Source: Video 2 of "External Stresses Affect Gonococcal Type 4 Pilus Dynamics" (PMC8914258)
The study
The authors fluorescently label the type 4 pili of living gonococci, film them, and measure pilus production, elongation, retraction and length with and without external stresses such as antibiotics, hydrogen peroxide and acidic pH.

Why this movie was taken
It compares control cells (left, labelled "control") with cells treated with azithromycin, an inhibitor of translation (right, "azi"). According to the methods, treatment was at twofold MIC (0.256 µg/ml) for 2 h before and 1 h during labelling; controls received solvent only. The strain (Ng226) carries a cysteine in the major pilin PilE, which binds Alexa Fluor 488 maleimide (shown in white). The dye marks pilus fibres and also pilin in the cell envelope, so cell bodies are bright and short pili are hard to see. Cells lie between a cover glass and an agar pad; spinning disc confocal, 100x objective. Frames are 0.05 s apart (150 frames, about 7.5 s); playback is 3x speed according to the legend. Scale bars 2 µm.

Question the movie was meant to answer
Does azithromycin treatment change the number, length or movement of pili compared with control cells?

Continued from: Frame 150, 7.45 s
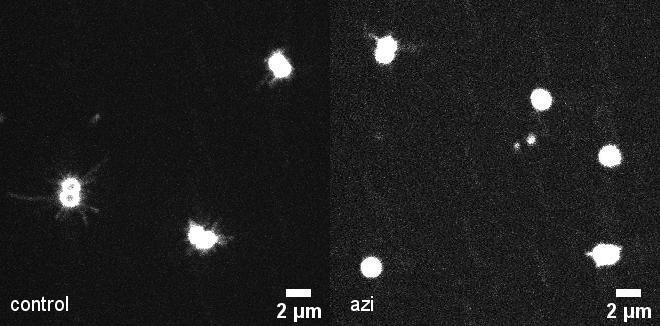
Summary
Gonococci assemble type 4 pili from membrane pilin and disassemble them again, processes known from other work to be driven by PilF and PilT. At 0.00 s the control cells carry many pili, the longest about 3 µm, while the treated cells range from bare to moderately piliated. Treated cells still cycle: some stubs appear and vanish within about 0.6–0.8 s (0.05–1.05 s). The elongated cell makes longer runs, growing a pilus to about 1.2 µm and withdrawing it by 1.40 s, then another to about 1.6 µm before reversing it (2.55–3.30 s). One round cell clears its surface several times and restarts after pauses of up to about 1.3 s (4.35–5.70 s). Neighbouring sites usually switch separately, suggesting control at each machine.

Controls extend and retract longer fibres, mostly turning directly from growth to retraction. One pilus instead holds near 2.9 µm for about 3 s, then grows to at least 4.8 µm (3.25–5.50 s). Extension runs at a median of about 0.9 µm/s in controls and 0.75 µm/s in treated cells, retraction at about 1.4 and 1.2 µm/s, with overlapping ranges. By 7.45 s two controls have thinned markedly, and three treated cells are smooth. Limited usable pilin and rarer initiation probably explain the treated state, but neither was measured.

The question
The movie answers partly. Treated cells display fewer and mostly shorter pili: at 0.00, 1.75, 3.65 and 5.45 s all three controls bear several fibres, whereas treated cells have mostly stubs or none. The difference is not absolute, because one treated cell keeps several fibres, including one of 2–3 µm early on, and two controls are sparse at 7.45 s. Pilus movement continues after azithromycin, as 3.65 s (pili out) and 5.45 s (withdrawn) show, with no large change in speed. Equal speed is not established: the slightly lower treated values could come from short stubs partly hidden in envelope glare, fibres tilt through focus, and display scaling may differ. Three controls and five treated cells in one pair of fields cannot establish the size of the effect; the same control field also appears in the ceftriaxone movie, so that movie adds no independent control.

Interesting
1. Treated cells differ in activity. The bare, round cell shows no pilus for 7.5 s, while the two longest treated bodies (about 2.1 µm, against about 1.6 µm for the round ones) keep pili most often. The controls are also long (1.9–2.3 µm), so division stage may contribute to the contrast between groups. Nor is bareness special to the drug: three cells in Movie S1, for which no treatment is named, also show no pili throughout, two of them elongated. Confidence: high for the difference, low for the link to shape or to azithromycin. Test: score many cells for shape, viability, pilin level and pilus initiation.

2. Treated cells restart after variable gaps, sometimes near an earlier site (elongated cell, 5.80–6.25 s), and pili at two of its sites turn from retraction back to growth before full withdrawal (3.75–3.80 s). Fixed machines may refire when pilin or PilF becomes available. Confidence: moderate for restarts, low for site reuse. Test: track fluorescent PilQ or PilF alongside pili, and titrate PilE expression.

3. Two controls lose most long fibres by 7.45 s. Fibre signal also falls around most piliated cells in Movie S1 and around one of two controls in the H2O2 movie, so the loss is not confined to this field. A detached particle dims by only about 15%, so bleaching alone seems too small; light-driven retraction, focus drift or chance remain possible. Confidence: high for the loss, low for any cause. Test: vary light dose and frame interval, add a ROS scavenger, and film longer.

